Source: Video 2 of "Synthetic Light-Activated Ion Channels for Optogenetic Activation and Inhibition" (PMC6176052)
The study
The authors fuse a bacterial enzyme that makes cAMP in blue light (bPAC) to ion channels opened by cAMP, and test the fusion proteins in Xenopus oocytes, rat hippocampal neurons and Drosophila larvae.

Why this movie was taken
It shows one living Drosophila larva carrying the fusion SthK-T-YFP-bPAC-Ex (SthK-bP) in its motoneurons, driven by ok6-Gal4. SthK is a potassium-selective channel from a bacterium. The larva gets one 600 ms pulse of blue light (473 nm, 0.3 mW/mm2); a blue spot in the picture marks the pulse. The image is a single greyscale view taken on a Leica DMi8 microscope; no fluorescent signal is described for it. The red clock appears to be minutes:seconds, running from 00:00 to 04:28 in the usable frames; playback is 6 times real speed. Scale bar 1 mm (bottom right). The paper does not say which end of the larva is which in these frames.

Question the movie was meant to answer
Do the larva's movement and body shape change after a short blue light pulse, and if so, how and for how long?

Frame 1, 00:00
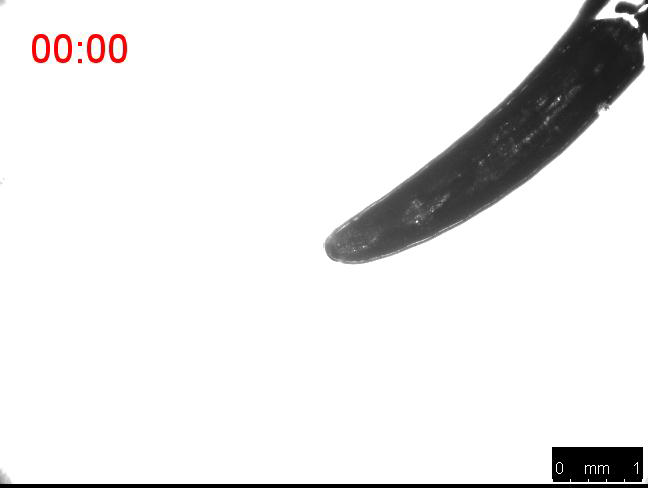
This Drosophila larva moves through a chain from nerve cord to body wall. In larvae generally, motoneurons in the ventral nerve cord fire in segment-by-segment waves and release glutamate onto body-wall muscles, which contract against the pressurised body fluid inside an elastic cuticle. The larva has no rigid skeleton, so its shape at any moment depends on muscle tone as well as on cuticle and fluid pressure.

Here ok6-Gal4 places SthK-bP in the motoneurons. Blue light should make bPAC produce cAMP, which opens the attached SthK channel. Potassium would then leave, holding the membrane near the potassium equilibrium potential and making spikes harder to fire. If motor output stops, muscles should lose drive and the body should slacken and perhaps lengthen. Because cAMP outlasts the light until phosphodiesterases break it down, the effect could far exceed the 600 ms pulse.

The larva shows no sign of the light pulse yet, so this is its baseline. Its opaque body is gently bent and roughly 1 mm wide, with more than 4 mm in view, and tapers to a smooth, rounded tip; the other end reaches the field edge, so full length cannot be measured. One still cannot show whether it is crawling, and I cannot tell head from tail.

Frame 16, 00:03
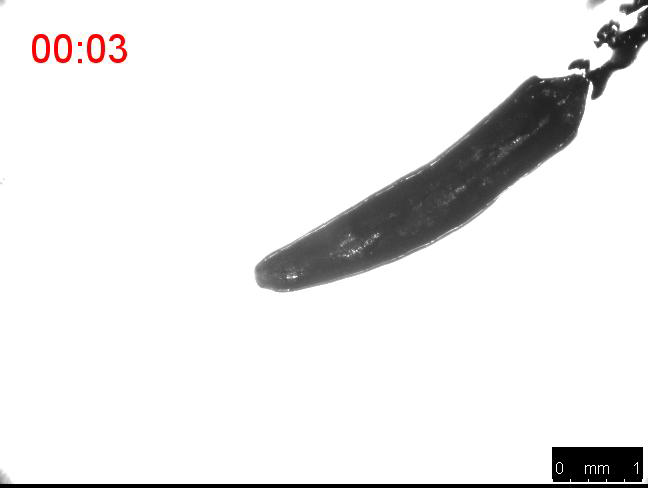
The larva is crawling, so before any visible light pulse its motoneurons are driving the body-wall muscles in coordinated sequence. The tapered end travels about 0.8 mm in 3 s, and in steps rather than a glide: it pushes out, pauses or draws back slightly while the blunt end catches up, then repeats. About two such strides fit here, each lasting a little over a second. That is close to the roughly 1.1 s stride of freely crawling third-instar larvae (PMC9199175), although this animal's pace, just under 0.3 mm/s, is slower than theirs.

This fits forward peristalsis, in which a contraction wave runs from tail to head. Muscles shorten the rear segments and pull the tail in, then the front segments extend. Body length follows: roughly 4.4 mm when the tip is extended, about 4.15 mm now, with the blunt end drawn up and a shallow waist ahead of it. I cannot follow single segments.

The earlier note left the ends undecided; the leading tapered tip is probably the head, though backward crawling is not strictly excluded. Any SthK-bP activity in the dark is evidently too weak to stop locomotion.

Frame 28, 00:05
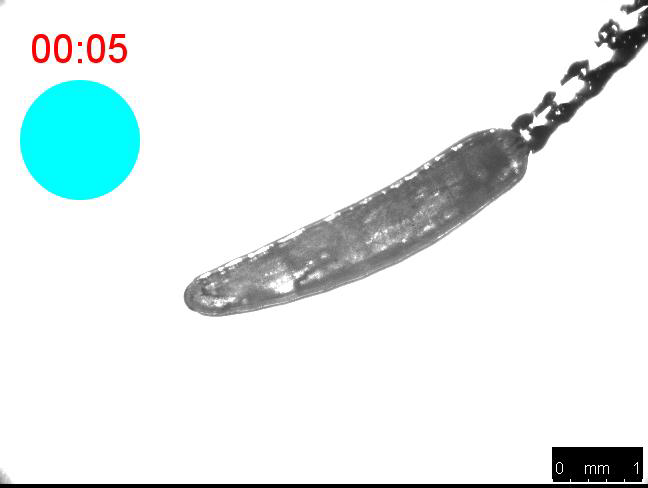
The larva crawls right up to the light pulse, so its motoneurons are still driving peristalsis when SthK-bP is first illuminated. Between the last view and this one the tapered end advances about 0.8 mm in 2 s, close to the earlier pace. It pushes out, draws back slightly as the blunt end rounds up, then pushes out again. Body length stays near 4.1 mm, within the stride-to-stride range, so the body wall has not visibly slackened.

Blue light is now probably starting cAMP synthesis by bPAC next to the SthK channels. As cAMP accumulates, the channels should open and let potassium out, opposing spiking. One frame within the pulse cannot show whether the last stride has been cut short; arrest must be judged from the frames that follow. The sudden brightening of the body is most simply blue light scattered from cuticle and tissue, and says nothing about channel activity.

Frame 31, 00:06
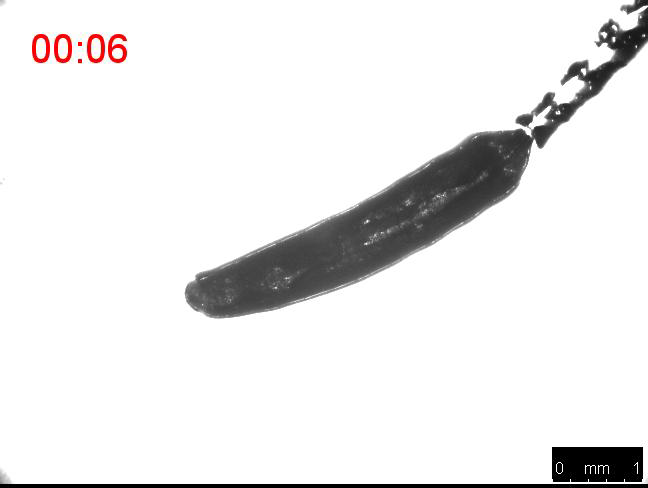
The larva shows no clear arrest yet. Just after the light pulse it holds the drawn-in posture that separates the strides of its normal crawl. The leading tip and the rear keep the positions they had during the pulse, and body length is about 4.15 mm, the same as between earlier strides. Before the pulse the tip also held still for about half a second between pushes, so a pause this short cannot show that motor drive is failing.

The small step behind the tip, where the foremost segments are partly drawn in, appeared in the same phase of earlier strides, and the rear was angular at 00:03 too. Both are therefore most simply ordinary segmental contraction, with motoneurons still firing.

The blue light is off, but the cAMP made during it probably persists, and SthK channels may still be opening. In cultured cells carrying SthK and bPAC, the potassium current needed about 12 s to peak after a 10 ms pulse (PMC6218482), although a smaller current could already oppose spiking. The body is darker only because illumination has ended.

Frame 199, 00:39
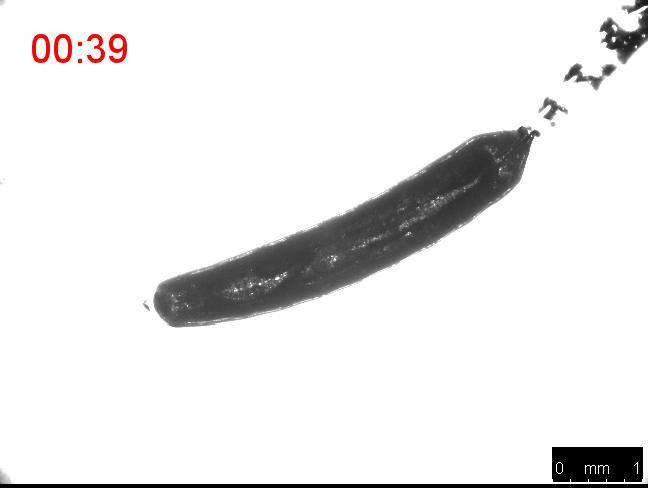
The larva pushes its head out once more and then loses peristaltic locomotion: this is arrest, not a pause between strides. The tip advances about 0.45 mm within the first second, completing the stride under way, but the rear never follows and stays in place for 32 s, time in which the earlier pace would have carried the animal about two body lengths. The body is therefore left extended at about 4.6 mm, some 0.2 mm longer than at full extension before the pulse, and slightly slimmer. Loss of muscle tone probably lets cuticle and fluid pressure hold it long, as expected if open SthK channels keep motoneurons from firing.

Silencing is incomplete. The front draws in slowly by 0.2–0.3 mm at 00:16–00:20, leaving a blunt end, and re-extends by 00:21. Its tip then varies only slightly, reaching about 4.7 mm body length around 00:28–00:34 before becoming blunt again. Some head or anterior muscles probably still receive drive, but no wave visibly follows along the trunk.

An arrest so much longer than the pulse fits lingering cAMP. A startle to light seems less likely, but this movie has no light-only control.

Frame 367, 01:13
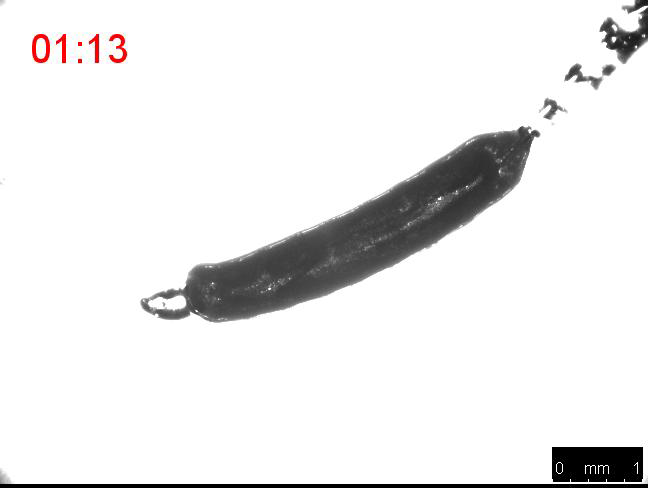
The larva passes through its quietest period and then begins to contract its front end, a little over a minute after the pulse. The body stays near 4.6 mm, and from about 00:47 to 01:00 even the head holds its position and outline. Head motoneurons are therefore probably silenced too, and this is likely the deepest inhibition seen so far, although the larva could also simply be resting.

Activity returns at the front only. The tip shifts slightly at 01:01, then the head withdraws by 01:07–01:09, taking the body from about 4.65 to 4.2 mm. It pushes fully out again at 01:10 and is drawn in once more by 01:12, leaving the blunt, shouldered end at 01:13. Two sharp infoldings within 6 s suggest active shortening of longitudinal muscles in the head and foremost segments, under returning motoneuron drive, rather than passive recoil. The clear loop ahead fills the space the tip vacated and is probably surface or oral fluid left behind.

No wave visibly runs along the trunk and the larva gains no ground, so coordinated output has not returned; lingering cAMP may still hold many motoneurons below threshold.

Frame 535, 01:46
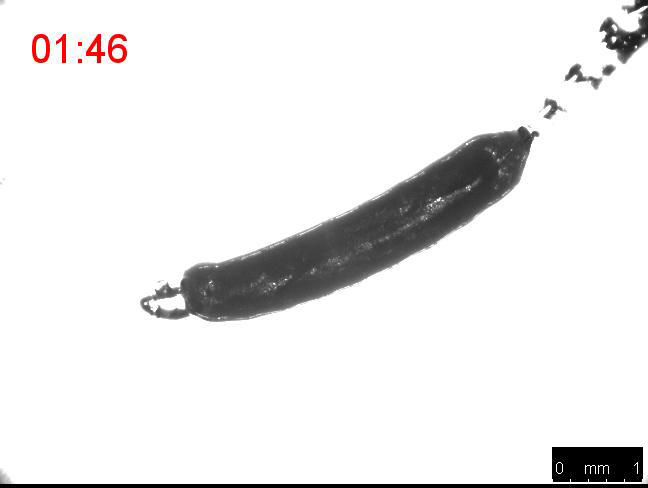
The larva's front end now moves repeatedly, but locomotion has not returned: up to 100 s after the pulse, anterior muscles are being driven while the rear half of the trunk stays put. The head extends at 01:16, is drawn in by 01:20, extends at 01:22, and is drawn in again around 01:24, 01:27 and 01:30, with brief extensions between. It then stays mostly out until a partial withdrawal at 01:42, extends at 01:44 and is blunt again at 01:46. Body length swings between about 4.65 and 4.15 mm. Withdrawals 3–7 s apart up to 01:30, after the still period around 00:50, show that anterior drive has grown.

Repeated infolding argues further for active contraction, with body fluid and cuticle probably pushing the front out again as muscles relax. Because ok6-Gal4 targets motoneurons, the upstream rhythm circuits may still be working, and anterior motoneurons may escape SthK-bP inhibition earlier through lower expression, faster cAMP breakdown or stronger input; this movie cannot separate these.

The rear never moves up and no wave visibly crosses the trunk, so each extension gains no ground. This is partial activity, not recovered peristalsis.

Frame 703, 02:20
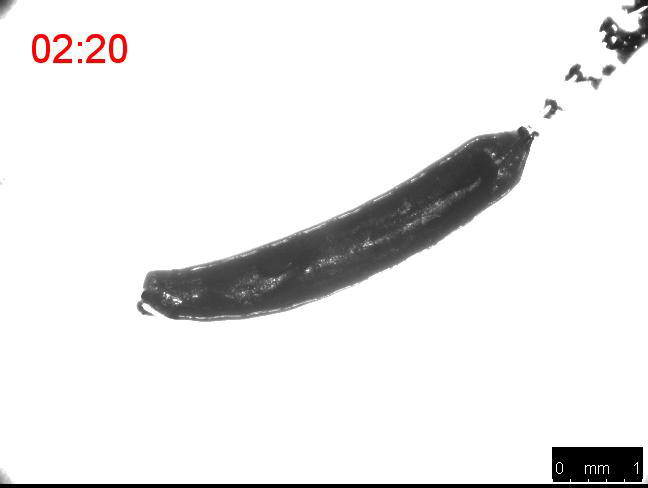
Peristalsis is still absent about 135 s after the pulse, and the motor output that remains is confined mainly to the front end. The larva's rear holds its place, no wave visibly crosses the trunk, and the animal gains no ground. The head is fully drawn in at 01:48 and pushes out by 01:52. It draws in briefly at 01:59 and again at 02:08, withdraws more slowly with a sideways bend by about 02:17, and re-extends by 02:20. Body length swings between about 4.1 and 4.7 mm.

Withdrawals are now about 9–11 s apart, fewer than in the burst before 01:30 and no deeper, so anterior drive is not growing steadily. The front is now skewed, with one shoulder pushed forward and the tip held back on the other side, probably because muscles on the two sides are unequally active.

Lingering cAMP probably still keeps enough trunk motoneurons below threshold to block a travelling wave. Slow recovery of those neurons after cAMP falls would look the same here.

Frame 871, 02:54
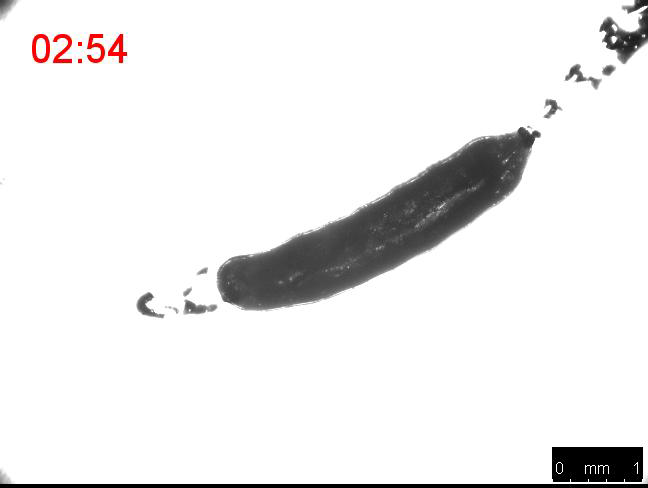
The larva is regaining motor drive about 165 s after the pulse: twice it contracts more strongly than at any earlier point, and between these contractions it makes its first sharp head sweep. After drawing in at 02:25 and hooking slightly sideways by 02:31, the front straightens by 02:36. The body then shortens to about 3.8 mm by 02:40, and by 02:43 the head has swung nearly perpendicular to the trunk. The bend is held for about 4 s before the head straightens by 02:48. Such a bend needs muscles on one side to shorten more than those on the other; exploring larvae sweep the head in this way by contracting anterior segments asymmetrically (PMC3156121).

The body shortens again to about 3.7 mm around 02:52, below its crawling range. Surface features of the mid-trunk are drawn toward the tail in both contractions and the outline turns scalloped, so contraction now reaches trunk segments as well as the head. Falling cAMP, with SthK channels closing, would let more motoneurons fire, though cAMP is not measured here.

The rear remains anchored and no travelling wave is visible, so this is stronger, broader activity but not yet peristalsis.

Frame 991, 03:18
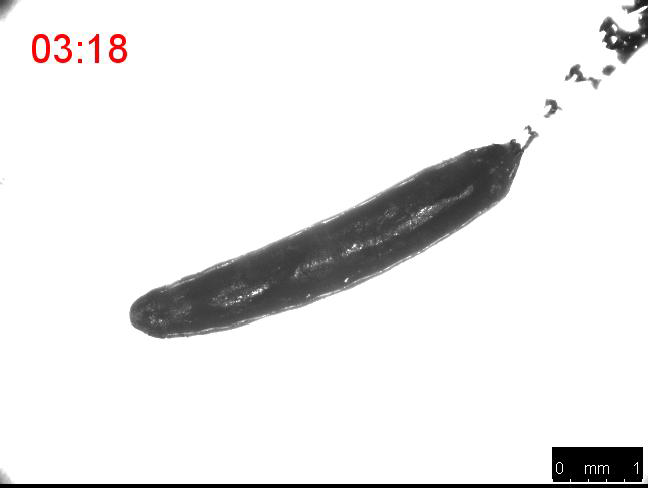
The larva releases the strong contraction and, from about 180 s after the pulse, its rear begins to creep forward for the first time since arrest. The trunk loses its scalloped outline as the body lengthens from about 3.9 to 4.6 mm by 03:00, so the broad contraction was brief rather than the start of sustained trunk tone. The front withdraws at 03:05, to roughly 4.1–4.2 mm, extends to about 4.7 mm by 03:12, withdraws again at 03:16–03:17 and is out once more by 03:18. These withdrawals keep a spacing of about 12 s.

The rear shifts by about 0.05 mm at 03:03, as the head draws in, and has gained roughly 0.15 mm by 03:18 in very small steps. Posterior muscles are probably regaining weak drive as cAMP falls, though pull from the contracting front or elastic recoil after stretching could also move the rear. The steps are far smaller than those before the pulse, and no wave visibly crosses the trunk. A strand of material now stretches behind the tail, so sticking may have helped hold the rear in place alongside SthK-bP inhibition.

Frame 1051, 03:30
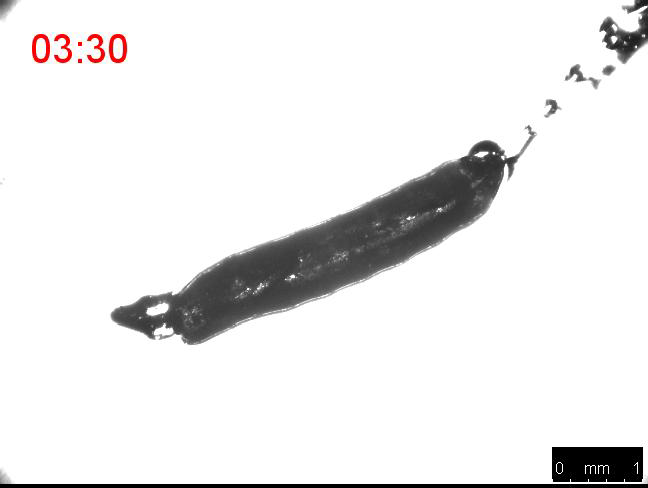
The larva is gaining ground more clearly: about 200 s after the pulse, head and rear advance in turn, so motor drive is returning along more of the body. The head extends by 03:22, draws in at 03:24, then pushes out farther by 03:25 and 03:28, a gain of roughly 0.2 mm. The rear follows in small steps by about 0.2 mm, mostly before 03:26, and slips forward from the strand behind it. Repeated rear movement favours renewed posterior contraction over the single elastic recoil considered earlier.

By 03:30 the head has withdrawn sharply and the body has shortened from about 4.7 to 3.9 mm, with a thicker, faintly scalloped trunk. Background shows through the pointed shape ahead, so it is probably mostly a fluid film around the space the head left.

The gap between head withdrawals has fallen from about 12 s over the preceding minute to 8 and then 5–6 s, as expected if cAMP is falling and SthK channels are closing. The burst around 01:20 was as fast without any rear movement, however, so head rhythm alone does not measure recovery. Progress is about a twentieth of the pre-pulse pace, and no complete travelling wave is visible.

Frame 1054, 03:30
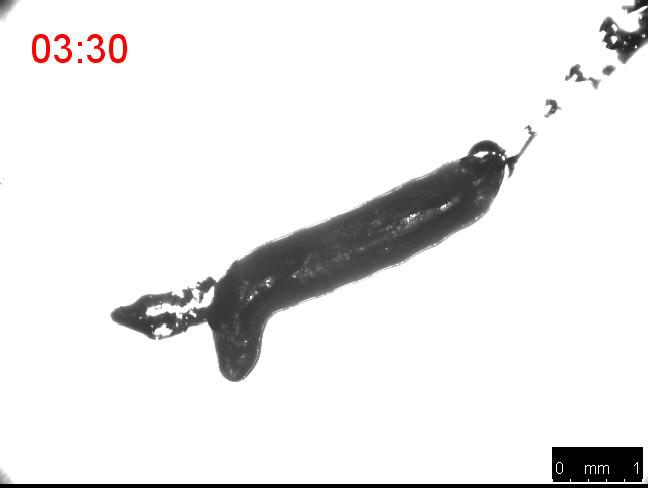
The larva follows its head withdrawal with a sharp head sweep, all within the same clock second, so some anterior motoneurons can now drive fast, strongly one-sided contraction. The head and foremost segments push out again by about 0.75 mm but point sideways, bent roughly 55–60° from the trunk axis. Longitudinal muscles on the inner side of the bend are probably shortening while the opposite side lengthens, with body fluid filling the extended head. Passive re-extension would more likely be straight, although adhesion to the fluid ahead could have helped deflect it.

The pointed shape stays behind as the head swings away, which confirms that it is residue and not part of the body.

This is the second large sweep since the pulse, consistent with exploratory head casting returning as SthK channels close. The rear holds still and no wave visibly crosses the trunk, so recovered steering of the head says little about the rest of the body.

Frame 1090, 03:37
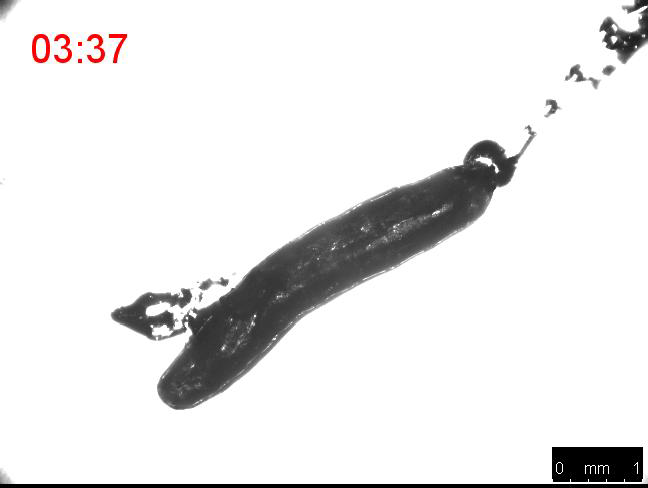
The larva turns its head sweep into a new heading, so about 210 s after the pulse anterior motor output is becoming regular as well as strong. The bend eases from roughly 55–60° to about 20° by 03:37 as the head lengthens along the new direction, probably because muscles on the inner side relax. By 03:36 the tip has drawn in by about 0.4 mm, and it is pushed out again by 03:37. The thin film it briefly leaves ahead supports the view that the earlier pointed shape is residue.

Head withdrawals now come about every 6 s (03:24, 03:30, 03:36), half the spacing seen between 02:28 and 03:17 but still well below the pre-pulse stride rate. Falling cAMP and closing SthK channels would give this trend, although the early burst before 01:30 was at least as fast, so other influences must act too.

The rear pulls about 0.1 mm away from its droplet by 03:34, slips back, then pulls away again, so posterior drive is probably present but weak. The flank also stays stuck to the residue, so adhesion may limit progress. No complete wave is visible.

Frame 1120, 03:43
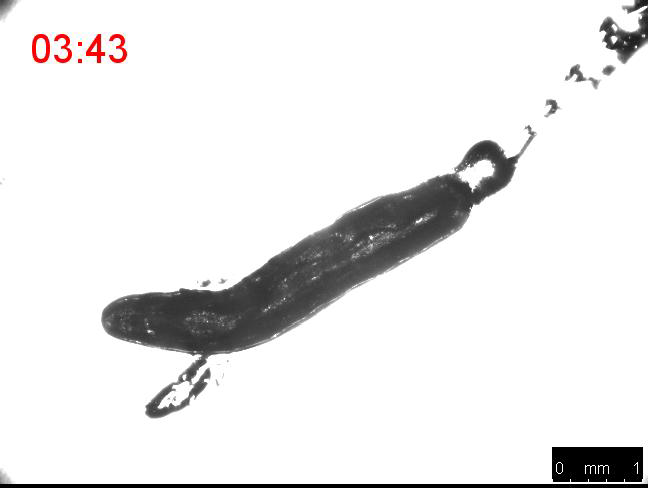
About 215 s after the pulse, the larva's posterior motor drive is strong enough to pull the rear forward and hold it there. The rear draws about 0.3 mm away from its droplet, mostly from 03:37 to 03:40, with little of the slip-back seen before. The head then withdraws deeply, shortening the body to about 3.9 mm, and by 03:43 re-extends to about 4.4 mm, having swung some 50° to the other side.

Rear first, then head, is the order of a forward stride. Posterior motoneurons are probably firing more reliably as cAMP falls and SthK channels close. I still cannot follow one wave through the trunk, and the rear's pace is only about a fifth of the pre-pulse speed.

The head now casts to either side of the trunk axis, so anterior muscles on both sides can be driven in turn. Deep withdrawals keep their interval of about 6 s. The head has swept over the old residue, so adhesion there no longer blocks it.

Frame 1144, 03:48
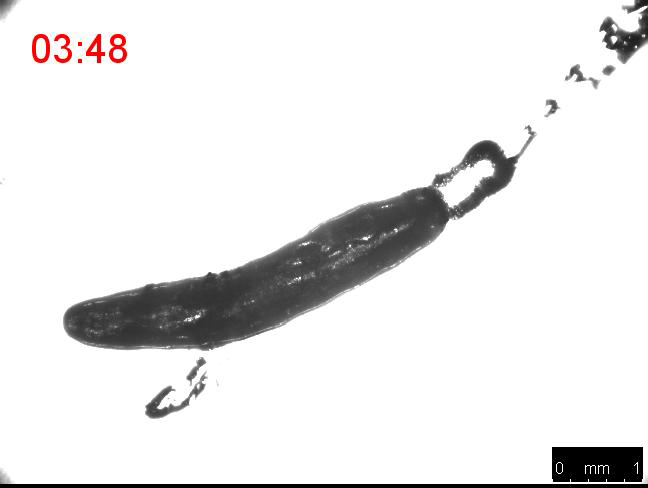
About 220 s after the pulse, the larva links rear and head movements into a stride-like sequence, its closest approach to crawling since the arrest. The rear moves up by 03:45 and again by 03:48, about 0.3 mm in all. The head extends, draws in by about 0.3 mm at 03:46–03:47, then pushes well past its earlier reach, gaining about 0.4 mm overall. Body length ends near 4.4 mm, so most of the gain is real forward travel rather than stretching.

The head withdrawal shortens the body about as much as the one before, to roughly 4.0 mm, but comes sooner, about 5 s after it. The sharp bend eases into a smooth curve, so less of the anterior effort goes into casting, probably because the two sides now contract more equally and the trunk takes part. Falling cAMP and closing SthK channels would allow this. The front flank also separates from the old residue, so reduced drag may help.

The pace is now about a quarter of the pre-pulse pace, slightly up from a fifth. I still cannot follow a single wave along the trunk, so recovery is partial.

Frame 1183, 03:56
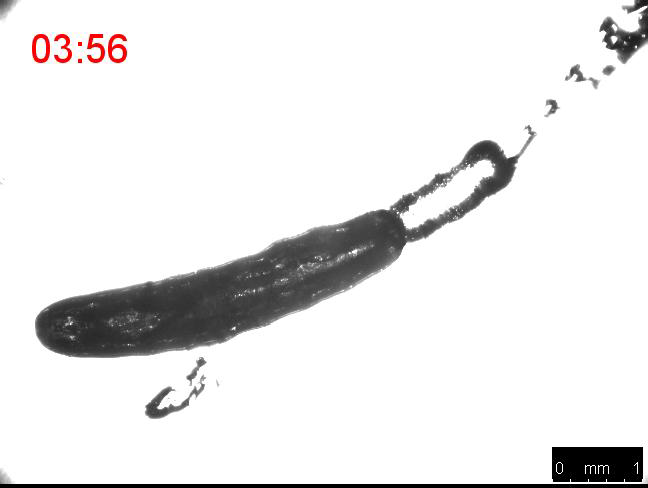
About 230 s after the pulse, the larva repeats stride-like cycles, so motor drive is probably becoming rhythmic along the body. The rear moves forward by 03:49, holds, and moves again between 03:52 and 03:54, gaining about 0.5 mm with little slip-back. After the first rear step the head draws in until 03:51, to about 3.9 mm body length, and re-extends; after the second it draws in by about 0.3 mm at 03:55 and extends by 03:56. It ends about 0.3 mm farther on, and the body is slightly shorter, about 4.2 mm.

In freely crawling larvae, head and tail move forward together in one phase of the stride, and a wave crosses the trunk in the other (PMC9199175). Here the second rear step begins with the head extended, so this resembles peristalsis, although I can only see local folds, not a continuous wave.

Each cycle takes about 4 s, against roughly 1.3 s before the pulse, and the rear moves at about a quarter of the original pace. Slow cycles would fit motoneurons still partly held back by residual cAMP and open SthK channels.

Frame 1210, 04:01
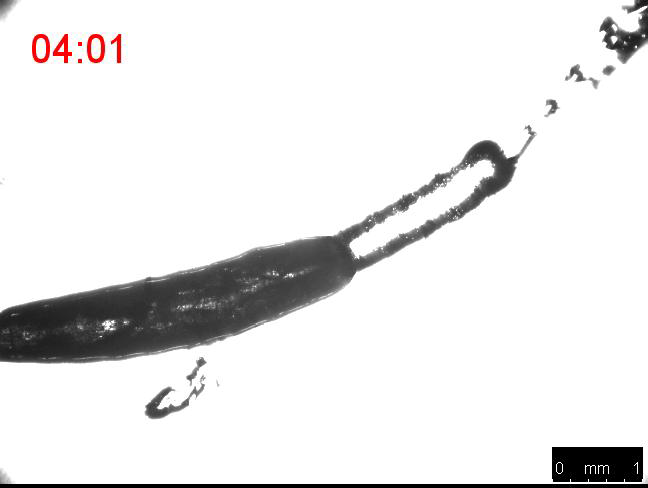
About 235 s after the pulse, the larva's motor drive supports larger and slightly faster stride-like cycles, with two rear steps about 3.5 s apart. The head stretches to about 4.5 mm body length at 03:57, and the rear moves up by 03:58 as the tip blunts. The head then withdraws deeply, to about 3.9 mm by 03:59–04:00, and pushes out at least 0.5 mm during 04:00. The rear steps again by 04:01, gaining about 0.6 mm in all.

This is more than a third of the pre-pulse pace, up from a quarter. As cAMP falls and SthK channels close, motoneurons probably reach threshold sooner in each cycle and recruit stronger contractions. The head withdrawal reaches about the same length as in the last two cycles and again comes about 4 s after the previous one, so the gain in pace comes mainly from larger rear steps. The small bubbly blob ahead is probably fluid left by the tip, since it stays put until the head covers it.

The head now leaves the field, so full length cannot be measured, and no continuous wave is visible along the trunk.

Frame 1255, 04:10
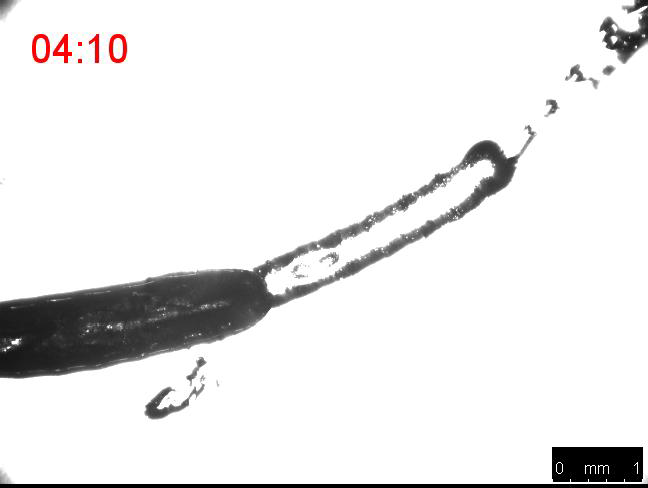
About 245 s after the pulse, the larva keeps its stride-like rhythm and carries its rear steadily out of the old position, so posterior motoneurons are now probably driving their muscles reliably. The head withdraws by 04:03, shortening the body to about 3.9 mm, and has pushed back out of the field by 04:04 as the rear moves up. The rear holds until about 04:03, steps forward between 04:04 and 04:06, then advances again by 04:08–04:09 and 04:10, about 1.1 mm in all with no lasting slip-back.

Its end alternates between drawn-in and angular, and smooth and rounded, roughly every 3 s, probably as the last segments contract and relax. The overall pace is about two-fifths of the pre-pulse pace, rising from about a third to a half after 04:06. This fits falling cAMP and closing SthK channels, although easing adhesion could also help.

Only the rear and trunk remain in view, so I can no longer check head coordination, and no continuous wave can be followed.

